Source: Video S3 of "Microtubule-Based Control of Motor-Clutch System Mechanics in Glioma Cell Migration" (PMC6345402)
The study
The authors treat cultured human glioma cells (U251 line) with microtubule-targeting drugs, measure migration, traction force and actin flow, and compare the measurements with computer models of how cells pull on their surroundings.

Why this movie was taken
It belongs to a test of whether microtubules and F-actin interact mechanically. A live U251 cell was co-transfected with mCherry-α-tubulin (microtubules) and eGFP-β-actin (actin) and imaged on collagen-coated glass by widefield fluorescence, 100× lens. No drug is mentioned for this experiment. Three panels show the same region at the cell periphery; from the text and colours, left is tubulin (grey), middle is actin (grey), right is the merge (actin green, tubulin red). One frame per second for 1 min; the printed clock runs from 0 to 60 sec. The white bar is not labelled; it is probably 5 µm, judging from the stated pixel size and the matching figure.

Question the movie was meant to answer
How do microtubules and F-actin at the cell edge move and change shape over one minute, and is there any relation between the two?

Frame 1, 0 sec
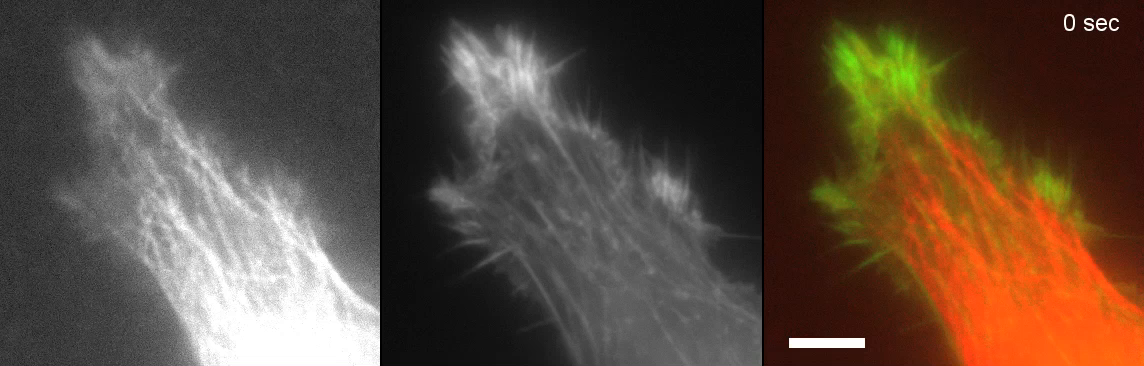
This glioma cell is holding a broad process out across collagen, with its two main filament systems sorted into overlapping zones. In migrating cells generally, actin polymerizing against the membrane pushes the edge out, while membrane resistance and myosin drive the network rearward. Adhesions that grip this flow turn it into traction. Microtubules usually grow with their plus ends outward and switch between growth and shortening. They carry cargo and regulate adhesions and contractility, and they can be bent or swept back where they couple to flowing actin. The movie probes that coupling: whether microtubules and actin deform or move together within a minute.

At the start, β-actin is concentrated in the ribbed tip and in patches along the flanks, which bristle with filopodia-like spikes, so the cell has probably been assembling actin at several sites. Thinner actin bundles run lengthwise through the shaft. α-Tubulin marks microtubules running roughly parallel to them, most thinning out before the actin-rich tip, where the faint, diffuse signal is probably mostly unpolymerized tubulin. Several microtubules curve near one flank, and others reach close to the actin patch on the opposite flank. Toward the thicker cell body, out-of-focus tubulin hides individual filaments. Alignment shows shared organization, but one frame cannot show mechanical linkage.

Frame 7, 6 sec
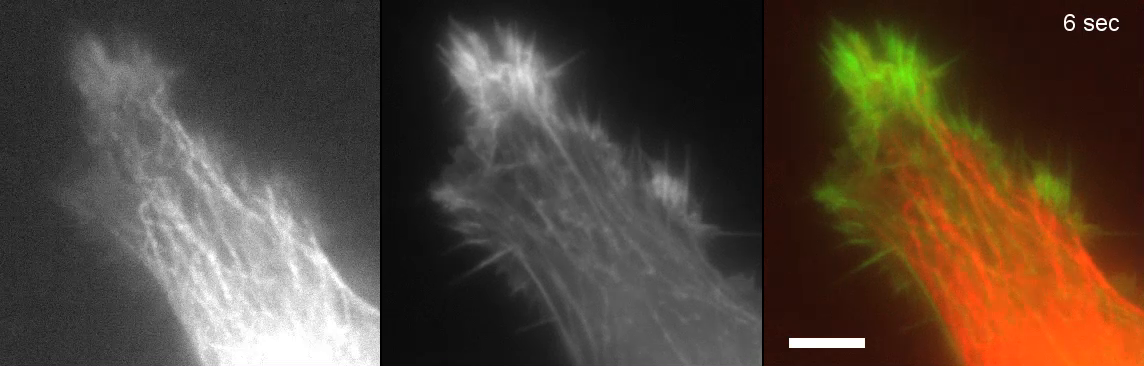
The cell is remodelling actin at its edge faster than it rearranges the microtubules behind it. Within these six seconds, a thin actin veil fills out part of the recess between the tip and the neighbouring flank patch, its edge moving out by almost 1 µm if the bar is 5 µm. The likely cause is a small lamellipodial protrusion, with new filaments pushing the membrane outward, although a membrane fold settling into focus could look similar. Inside the tip, the actin ribs slide rearward at about 20 nm/s while the front makes at most a small advance. New actin must therefore be added near the front at about the rate the network flows back. The shaft's lengthwise actin moves rearward by only about 3 nm/s, so the flow is largely confined to the tip.

Most microtubules keep their paths, including the curved ones beside the changing flank, and none clearly grows into the new veil. This local protrusion therefore seems not to need an accompanying microtubule, at least at first. Tubulin signal fades broadly while individual filaments persist, which fits photobleaching better than depolymerization.

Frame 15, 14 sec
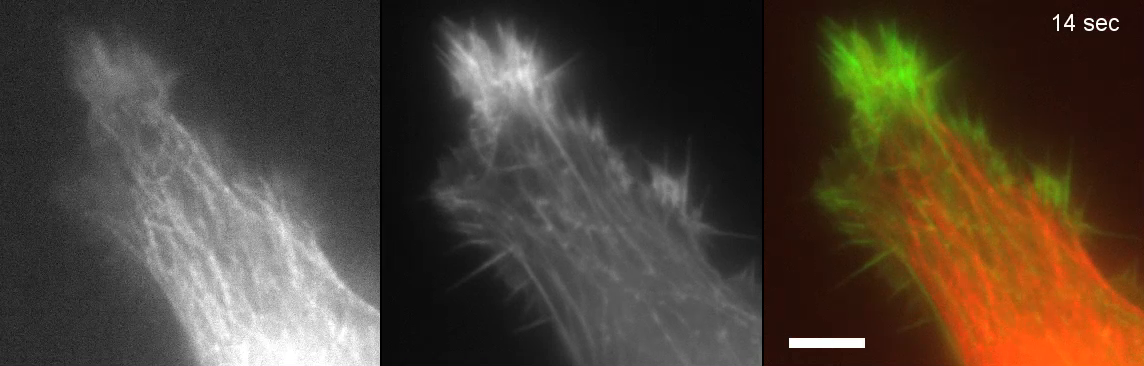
The cell is now reorganizing both filament systems, but not in step. In the dense actin patch on the flank opposite the veil, actin thins into separate ribs and its densest area shrinks by about a quarter, although actin in the shaft keeps its brightness. Filaments there are therefore probably disassembling or flowing inward rather than bleaching. The long spike at the patch's bodyward end persists, but the spikes between this patch and its smaller neighbour lean together until their tips meet at about 8 sec. By 14 sec a faint, rounded sheet stands in their place. Zipping of neighbouring bundles or collapse of the membrane between them could draw them together.

The tip's ribs keep sliding rearward at just over 20 nm/s without a clear net advance, as expected of assembly balanced by flow. Among the microtubules, the hooked group near the veil-side flank becomes less conspicuous, and straighter filaments now run from there toward the tip. Growth, shortening, bending or sliding could each explain this. The neighbouring lengthwise actin bundles largely keep their courses, so microtubules can apparently rearrange locally without those bundles deforming alongside them. That argues against rigid coupling everywhere, but leaves weak or intermittent links possible.

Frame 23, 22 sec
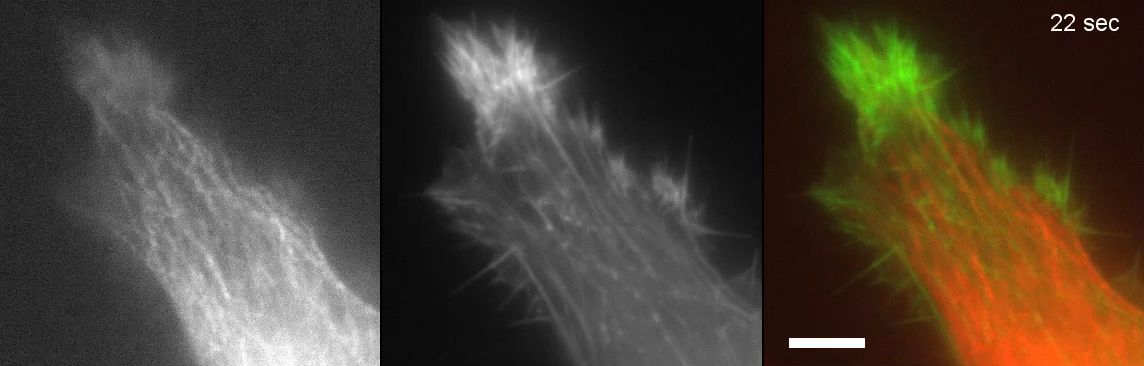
The cell is rearranging microtubules along the flank opposite the veil while the actin beside them keeps thinning. Microtubules that pointed outward toward the dense actin patch at 14 sec now lie more nearly parallel to the edge, passing beneath the bases of the patches. Growing ends deflected by dense actin, or inward flow bending them sideways, could both produce this; shortening of the outward-pointing filaments is another possibility. The patch's actin creeps inward at only several nanometres per second, so flow alone would bend them little in this time.

A small gap in the dense patch closes by about 19 sec, but the patch as a whole goes on losing actin and its densest area roughly halves. Disassembly is therefore outpacing assembly there. The faint sheet beside it withdraws by 20 sec, and the smaller patch condenses into a distinct knob. The long filopodium-like spike persists, as stable bundles would. Beside the tip, a thin actin lobe begins to spread from about 16 sec next to a slanting spike, and the tipward part of the veil draws back.

The lengthwise actin bundles again hold their courses, so any mechanical coupling is more likely at the dynamic margin than along the shaft, but proximity alone does not prove it.

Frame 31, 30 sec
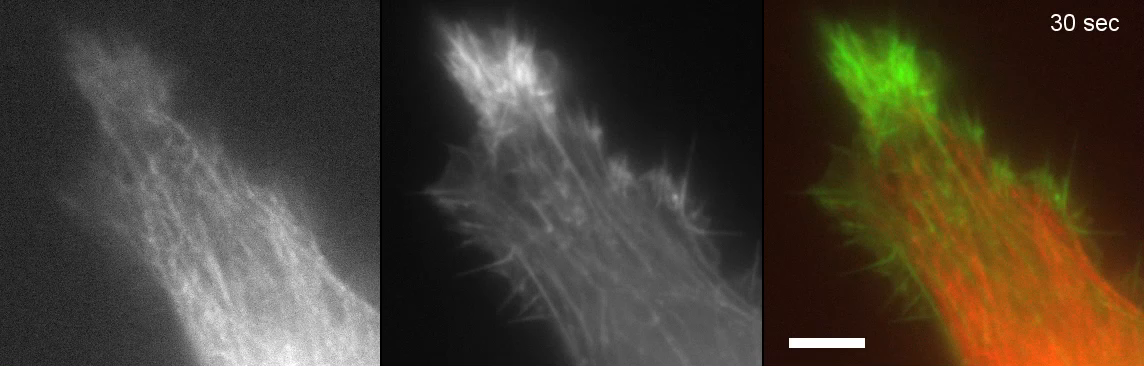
The cell is replacing spiky edge with sheet-like edge at several sites while its overall outline holds. Beside the tip, the slanting filopodium-like spike shortens and vanishes between about 22 and 26 sec. The thin lobe that was already spreading next to it extends across its base and rounds off. New branched actin probably spread the membrane around the spike, or a ruffle folded it back; a small bleb is less likely but possible. On the flank opposite the veil, the dense patch extends a faint arc toward the neighbouring knob, and a thin rim bulges out bodyward of it. A compact actin focus stands out more strongly at the base of the patch's long spike as the actin around it thins. It creeps inward with the patch, which fits a knot of filaments in the flowing network better than a fixed adhesion.

The microtubules beneath this patch still run mostly along the edge. In the veil-side lobe, a faint tubulin filament begins to lengthen outward from the shaft by 28-30 sec. Near the neck, a microtubule is hooked where the tip's rearward-flowing actin meets the nearly still shaft. Buckling against that flow is plausible, but the neighbouring lengthwise bundles do not bend with it, so linkage remains unproven.

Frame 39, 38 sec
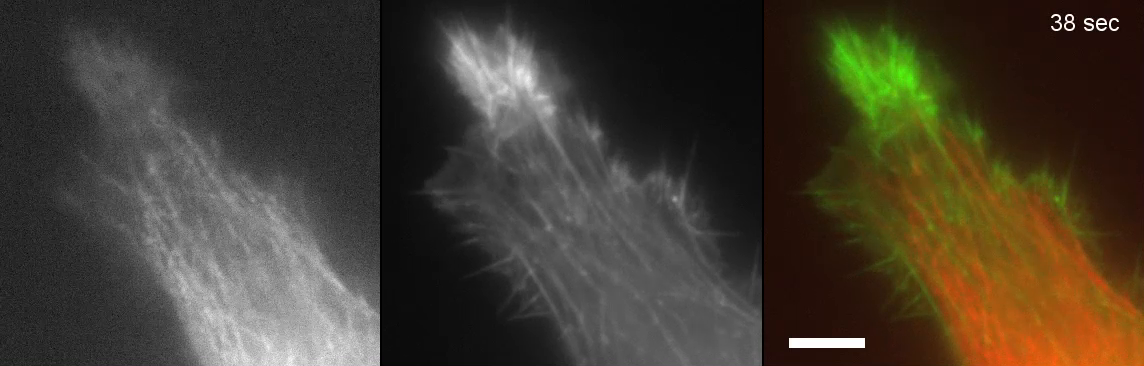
The cell is sending a microtubule into the thin lobe on the veil-side flank, where actin had spread earlier without one. The filament's far end moves outward along one nearly straight path until about 33 sec, then holds near the lobe's margin, with the filament becoming clearer by 38 sec. Its advance of roughly 0.3 µm/s, though approximate because the end is faint, fits plus-end growth better than a sideways swing. It is somewhat faster than the mean growth of about 7-12 µm/min reported in another glioblastoma line (PMC4350359), so sliding or entry into focus may contribute.

The lobe, which had drawn back, widens again around its pointed spike just as the microtubule arrives. Its first spread needed no visible microtubule, but this second one could have been helped by it; timing alone cannot decide. A thin sheet also begins to fill the recess between lobe and tip.

Beside the tip, the rounded lobe enlarges briefly and then fades, which fits a transient ruffle. The bright stub left at the base of the lost spike is carried rearward along the tip at about 30 nm/s, showing the actin flow directly. The hooked microtubule at the neck persists without matching bending of the lengthwise bundles. On the opposite flank, the compact focus begins to dim.

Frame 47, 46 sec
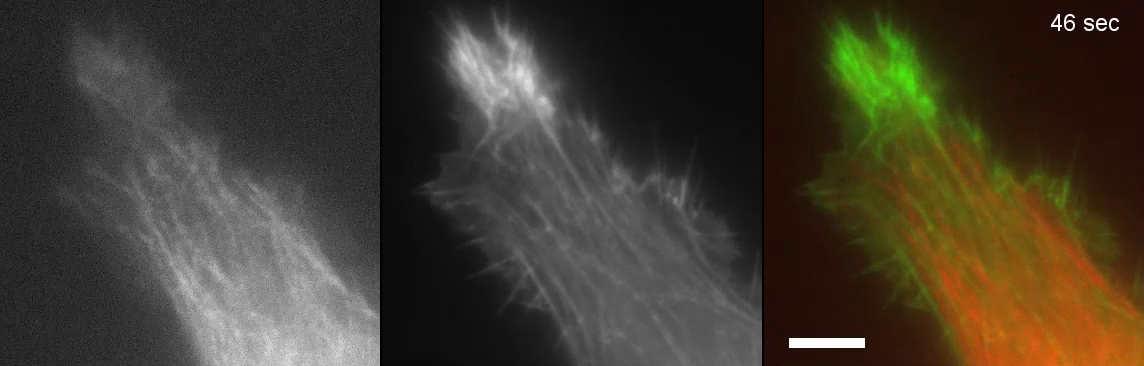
The cell is pushing out a broad rounded lobe on the flank opposite the veil, just bodyward of the compact actin focus. A narrow rim already present there spreads outward by about 1 µm in these eight seconds, fastest at 39-42 sec, until it envelops much of a short spike. Its weak, even β-actin signal fits a thin lamellipodial sheet filling in around a stable bundle. A small bleb, inflated by pressure before actin accumulates beneath its membrane, is a real alternative given the speed and roundness. The neighbouring microtubules stay parallel to the edge and none visibly enters, so this protrusion seems to begin without them.

In the older veil-side lobe, the slender microtubule persists and others now fan out near it. A thin sheet fills the recess between this lobe and the tip by 44 sec, and a fine actin strand emerges from the tip's base into it from about 43 sec. By 46 sec a faint tubulin filament appears to cross the neck into the rear of the tip, so the actin-rich zone is probably not closed to microtubules.

Beside the new lobe, the single actin focus dims and a group of short ribs becomes distinct, suggesting local bundling. The tip's actin again shows two rib groups with a notch between them, still flowing rearward without clear advance.

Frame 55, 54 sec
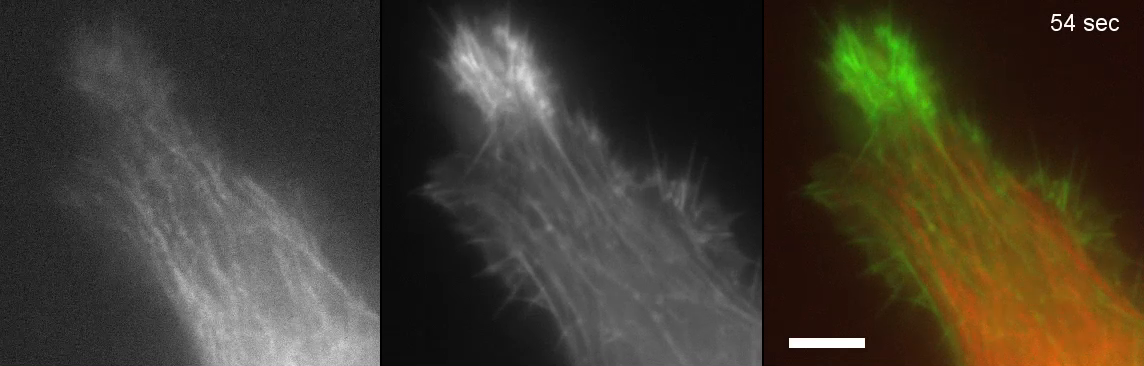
The cell is turning the new flank lobe from a smooth, rounded sheet into a ribbed, scalloped one. Its outward spread stops by about 50 sec. Its rim then draws into points, with the membrane sagging between them, while actin ribs sharpen inside and a denser actin spot forms at the lobe's base. Filaments in the sheet are probably bundling into microspikes that hold the membrane out, while the unsupported edge between them withdraws. These radiating ribs favour a lamellipodial sheet over the bleb considered earlier, although a bleb that later gained actin is not excluded.

The adjacent microtubules still run along the lobe's base and none visibly enters, so neither protrusion nor this reshaping seems to require them there. In the older veil-side lobe, by contrast, the fanned microtubules remain, dimmer but still traceable near the margin, so their entry lasts at least 20 seconds.

At the tip's base, the fine straight actin strand lengthens toward the veil-side flank at roughly 0.2 µm/s, which fits elongation or zipping of a bundle. The sheet in the recess beside it retreats or lifts out of focus. The half of the tip front away from the veil edges forward by a few tenths of a micrometre while parts of the other half withdraw, so the mean front scarcely moves. The lengthwise bundles stay in place.

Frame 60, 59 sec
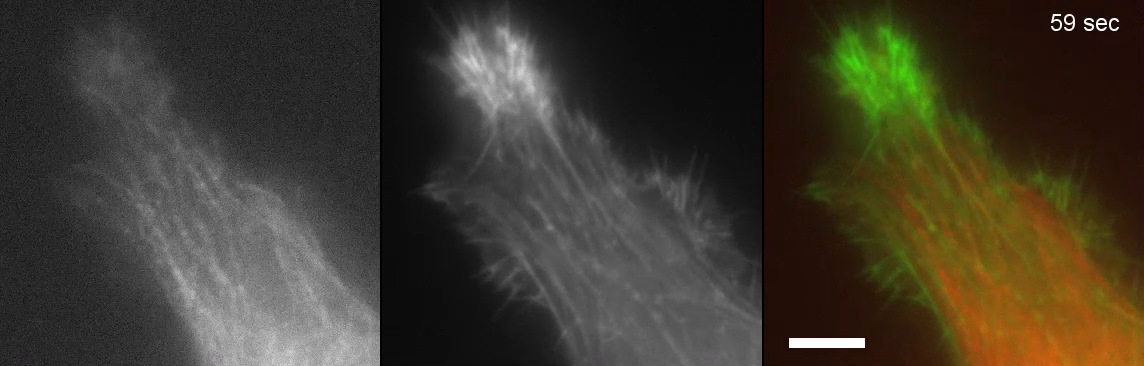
The cell is probably bending a microtubule beneath the dense actin patch opposite the veil. The outermost filaments there run nearly straight along the edge until about 56-57 sec. Over the next two seconds the tipward part of one turns progressively toward the shaft, forming an arch, and no straight filament remains in its place. That gradual swing makes bending likelier than a second filament coming into focus, though replacement is not excluded. Growth against resisting actin or a motor pushing along the filament could buckle it this fast. The neighbouring actin creeps by only several nanometres per second, too slowly to move a filament this far in two seconds unless stored compression is suddenly released.

The actin patch keeps its spikes, and the lengthwise bundles stay nearly straight, so the cell shows no matching actin deformation. Any coupling is therefore probably local and intermittent.

In the veil-side lobe, the slender curved microtubules persist. The fine strand from the tip's base reaches still farther toward the flank. Actin at the tip partly closes its notch into a more continuous fan of ribs, without clear mean advance, while its rearward flow continues, perhaps more slowly than at the start.

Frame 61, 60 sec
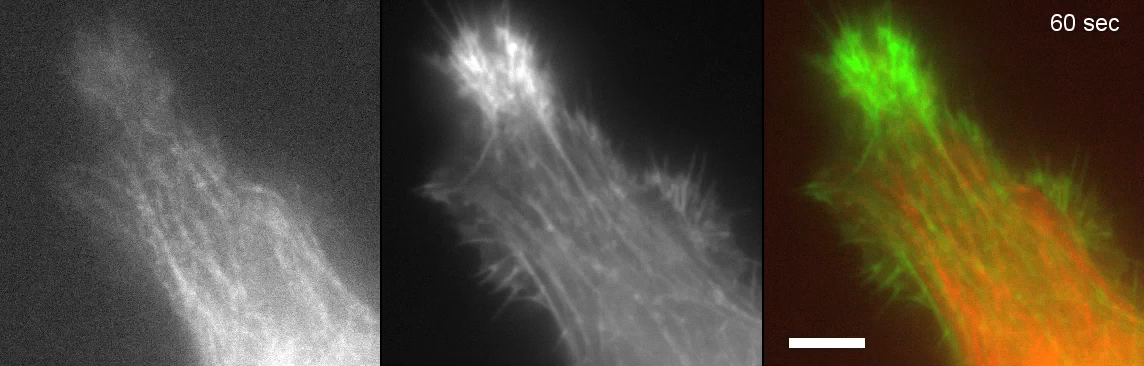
The cell makes no large structural change in this last second. Both tubulin and actin signals rise, but so does the empty background, so this is a recording or display change rather than sudden polymerization.

The arched microtubule path beneath the dense actin patch is still present and perhaps slightly more curved, so it is not a single-frame flicker and fits continued bending. The patch's spikes and the lengthwise actin bundles keep their courses beside it. The fine strand from the tip's base can now be traced almost to the veil-side flank spikes.

Over the minute, actin in the tip flowed rearward at roughly 10-25 nm/s while the shaft's bundles stayed nearly still. The front made little mean advance, so assembly largely fed this flow. Microtubules rearranged mainly behind and along this moving margin. The lobes first spread without a visible microtubule, but one entered the veil-side lobe and stayed. The lack of shared bending argues against rigid coupling to the shaft's bundles, which barely moved anyway. Coupling to flowing actin remains possible at the neck, where curved microtubules meet the tip's flow. Testing it would need marked points along individual microtubules, or a perturbation of one system.

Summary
This glioma cell keeps a fairly stable process while constantly rebuilding its actin margin. Lengthwise actin bundles and roughly parallel microtubules occupy the shaft, while β-actin concentrates in the ribbed tip and in spiked flank patches (0 sec). Actin in the tip flows rearward at roughly 10-25 nm/s throughout, if the bar is 5 µm, whereas the shaft's actin moves by only 2-5 nm/s. The tip front makes little mean advance, with one half creeping forward late while parts of the other withdraw, so assembly at the front is largely balanced by this flow. A thin veil spreads on one flank by 6 sec, probably through branched-actin assembly. The dense patch on the opposite flank loses actin from the start to about 30 sec, without matching loss in the shaft, and nearby microtubules lie along the edge by 22 sec. A lobe beside the tip starts at about 16 sec, rounds off as a neighbouring spike vanishes, and fades after about 38 sec. A microtubule extends into the veil-side lobe at about 28-33 sec and stays. A lobe beside the opposite patch spreads by about 1 µm between 38 and 46 sec and becomes ribbed by 54 sec. A microtubule path beneath that patch arches at 58-60 sec. The tubulin fading is probably mostly photobleaching.

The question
The movie answers the question partly. Actin at the margin flows rearward and remodels spikes, ribs and sheets within seconds, whereas microtubules reorient, curve and sometimes extend behind it (compare 0, 14, 38 and 60 sec). The two systems share alignment along the shaft. The veil-side lobe first spreads without a visible microtubule, then draws back and widens again around the time one arrives (28-38 sec). The opposite lobe forms and becomes ribbed without visible entry (38-54 sec). The arched microtubule bends within about two seconds, while the actin beside it creeps by only several nanometres per second and the lengthwise bundles do not bend (56-60 sec). This argues against rigid coupling everywhere. It does not exclude coupling at the neck, where curved microtubules meet the tip's rearward flow, because points along a microtubule cannot be followed.

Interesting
1. The late flank lobe changes from smooth sheet to ribbed, scalloped edge (46-54 sec). Branched filaments may be bundling into microspikes. The shape change is clear; the mechanism is moderately likely. Inhibiting Arp2/3 or depleting fascin, with a membrane marker to recognise blebs, would test it.

2. A compact actin focus becomes prominent at a spike's base (26-34 sec), creeps inward, and dims as the neighbouring lobe spreads (38-46 sec). Its inward creep favours a knot in the flowing network over a fixed adhesion, but local contraction or assembly is also possible. The order is fairly clear, but any causal link is a guess. Imaging paxillin and VASP over many such events would help.

3. A fine actin strand emerges from the tip's base at about 43 sec and lengthens toward the veil-side flank at roughly 0.2 µm/s, almost reaching its spikes by 60 sec, while the sheet in the recess withdraws or lifts. It may be a growing or zipping bundle that could later carry tension between the two sites. The lengthening is clear, the tension a guess. Formin inhibition, myosin imaging and laser cutting to look for recoil would test it.

